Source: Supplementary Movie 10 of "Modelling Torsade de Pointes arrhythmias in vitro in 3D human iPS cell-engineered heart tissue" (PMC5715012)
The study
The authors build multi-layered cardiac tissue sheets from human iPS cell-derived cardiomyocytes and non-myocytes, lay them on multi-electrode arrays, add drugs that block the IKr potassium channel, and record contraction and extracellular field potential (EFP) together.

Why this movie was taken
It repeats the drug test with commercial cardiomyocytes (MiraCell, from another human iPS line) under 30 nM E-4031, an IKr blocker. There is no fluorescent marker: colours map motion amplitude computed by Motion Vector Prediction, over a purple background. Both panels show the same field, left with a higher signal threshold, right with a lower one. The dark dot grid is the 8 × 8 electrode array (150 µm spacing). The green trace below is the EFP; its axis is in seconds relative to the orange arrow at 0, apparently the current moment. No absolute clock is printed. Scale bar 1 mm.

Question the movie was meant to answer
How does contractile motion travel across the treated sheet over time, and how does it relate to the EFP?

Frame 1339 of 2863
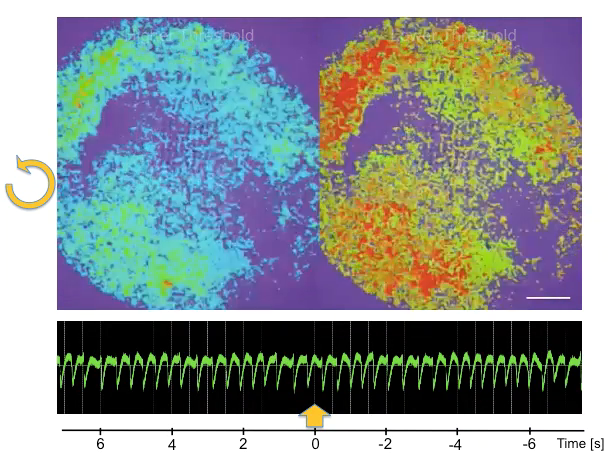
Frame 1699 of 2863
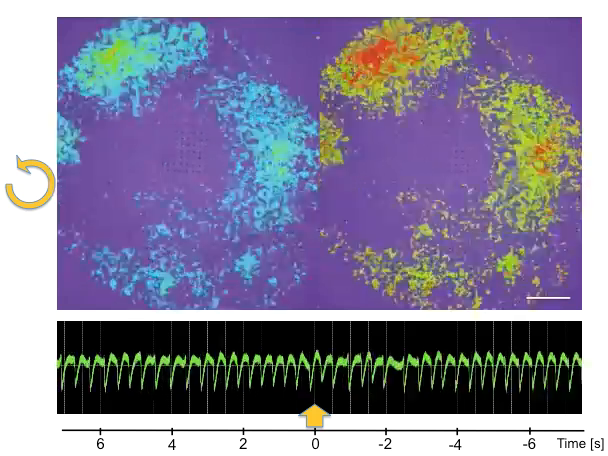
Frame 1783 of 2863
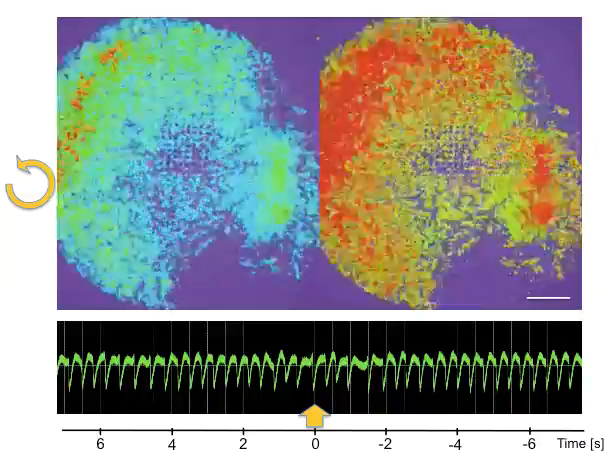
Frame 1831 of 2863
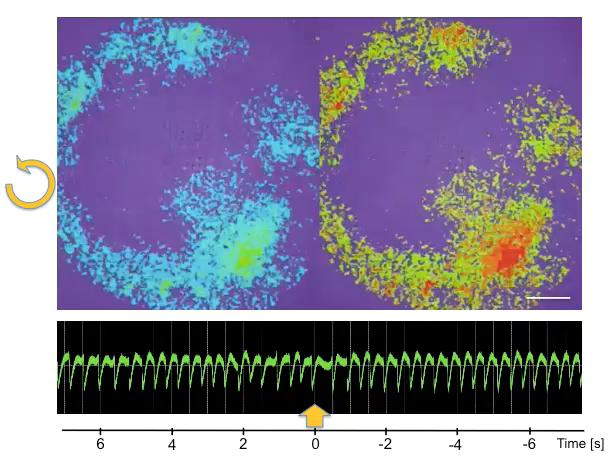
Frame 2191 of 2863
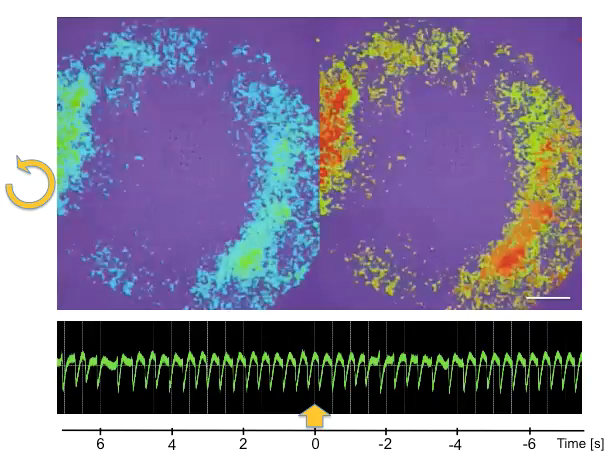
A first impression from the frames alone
The longest interval of the run ends in a cross-sheet sweep like the first beats, so the tachycardia may have stopped and restarted. Seen: during the 0.55-0.56 s interval movement shrank to the entry side, then crossed the array to the far side in about 0.2 s and covered nearly the whole sheet. The two onset beats (frames 1-13 and 229) had the same path and speed. The counterclockwise bias of earlier stretches was not clear afterwards. Inference: a circuit may have blocked for one cycle and been restarted by the same entry-side trigger, so the record could hold two linked episodes. Simple delay of one driver, with a stronger contraction after longer recovery, would look similar.

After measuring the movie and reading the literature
Long beat gap: stop and restart not shown
In a drug-treated human heart-cell sheet, one unusually long gap between racing beats ended in a broad left-to-right sweep that partly resembles the first beats, but movement never stopped and kept turning around the rim, so a continuing, shifting rotation is more likely than a stop and restart, although electrical mapping would be needed to decide.

The decisive tests cannot be run on this file: it shows one field-potential channel and motion, not voltage, and available frames are 83 ms apart. Whether excitation stopped is therefore untested, as is tracking of the spiral centre.

What is seen: a drug-treated human heart-cell sheet races at about 2.7 beats per second, and one gap lasts 0.53 s against a mean of 0.37 s. It ties with 15.56-16.08 s, and two more reach 0.50 s. It ends in a sweep crossing the electrode array in about 0.17 s, with the largest rise in moving area of 114 beats.

The reader's resemblance to the opening beats has substance. This beat ranks 2 of 114 against both opening beats, and its left rim is much more active than at the other three gaps of 0.50 s or more (0.97 against 0.54-0.75). Longer recovery does not explain that: onset likeness is unrelated to interval (rho -0.01), although moving area does rise with interval (rho 0.68).

Three results speak against a restart. The sheet never falls silent: 22% of the panel still moves, against 0.3% in the true pause. The active rim sector passes from right to top, left and bottom, 259 degrees counterclockwise in 4 of 4 steps, whereas the opening beats light the left half almost at once. And the most onset-like beat, at 40.28 s, has the same left start while 38-58% of the panel is moving just before it, so such a sweep needs no stop. Rotation is net counterclockwise in 12 of 15 beats after gaps over 0.43 s; three go the other way, including 8.47 and 40.28 s, where sampling may mislead.

The authors describe this movie as meandering re-entry and say meandering changes the beat interval. In their Movie 7, the six largest surges match 6 of 6 listed drift times, but those follow deep dips that the Movie 10 event lacks, so the comparison is only supportive.

I put a continuing rotation with one slow, displaced turn at about 60%, restart by the left-side trigger at 20%, a late repetitive focus at 12% and display or sampling effects at 8%. Mechanical motion outlasts the last electrical deflection by about 0.3 s, so a brief electrical gap could be hidden. Claims here cover one sheet. The loss of counterclockwise bias afterwards cannot be judged. The caption says clockwise, but the on-screen arrow is counterclockwise. The kind of event is covered by the paper; the specific beat is not described.

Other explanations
(1) Circuit blocked, left-side trigger restarted it: about 20%. For: rank 2 of 114 for onset likeness, left-rim occupancy 0.97, partly left-to-right array crossing; 2 of the 5 longest gaps with motion data (31.00, 40.28 s) end this way. Against: no lull in motion; one-way rim order; the 40.28 s beat has the same left start with 38-58% of the panel moving just before it, so this sweep does not need a stop.
(2) Repetitive left-side focus drives the run and fired late: about 12%. For: the left/upper-left rim is active in most frames. Against: one-way rim advance. One EFP channel cannot decide.
(3) Mixed contraction and relaxation signals, thresholds or sparse sampling create the pattern: about 8%. Against: the interval comes from the EFP, and both threshold panels agree.
EFP shape is neutral: the 31.00 s beat correlates 0.89 with both onset and tachycardia means. It lies toward the onset side of the run (5-95% limits of the difference -0.34 to +0.05), as do several other beats.

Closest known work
PMC5715012 (opened): same movie; attributes changing intervals to a meandering centre and lists drift times for Movie 7. Left over: this particular beat and its onset-like path. 
PMC10948600 (opened, passages): review; drifting rotors perpetuate TdP, and Doppler effects of drift can explain changing waveforms; also describes mixed focal and re-entrant beats. Differs: hearts and models with voltage mapping. 
PMC10411729 (opened, passages): dog TdP; long episodes contain re-entry loops, short ones are focal. Differs: needle electrodes in vivo; no one-cycle stop and restart in the passages read. 
PMC7876465, PMC13710728: search openings only, not opened.

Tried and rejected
Two early EFP stitches with false scroll steps, replaced by a fixed 29.9-frame schedule. Finer frames not available. Angular kymograph for fast beats: aliased. EFP beat shape: neutral. Movie 7 intervals: failed, no result claimed. Supplementary Fig. 9a match: inconclusive. My earlier statements that ordinary beats match the onset equally well and that three other long gaps end in the same order were too strong; the per-beat test shows rank 2 of 114 and a different left-rim pattern, and I lowered the probability.

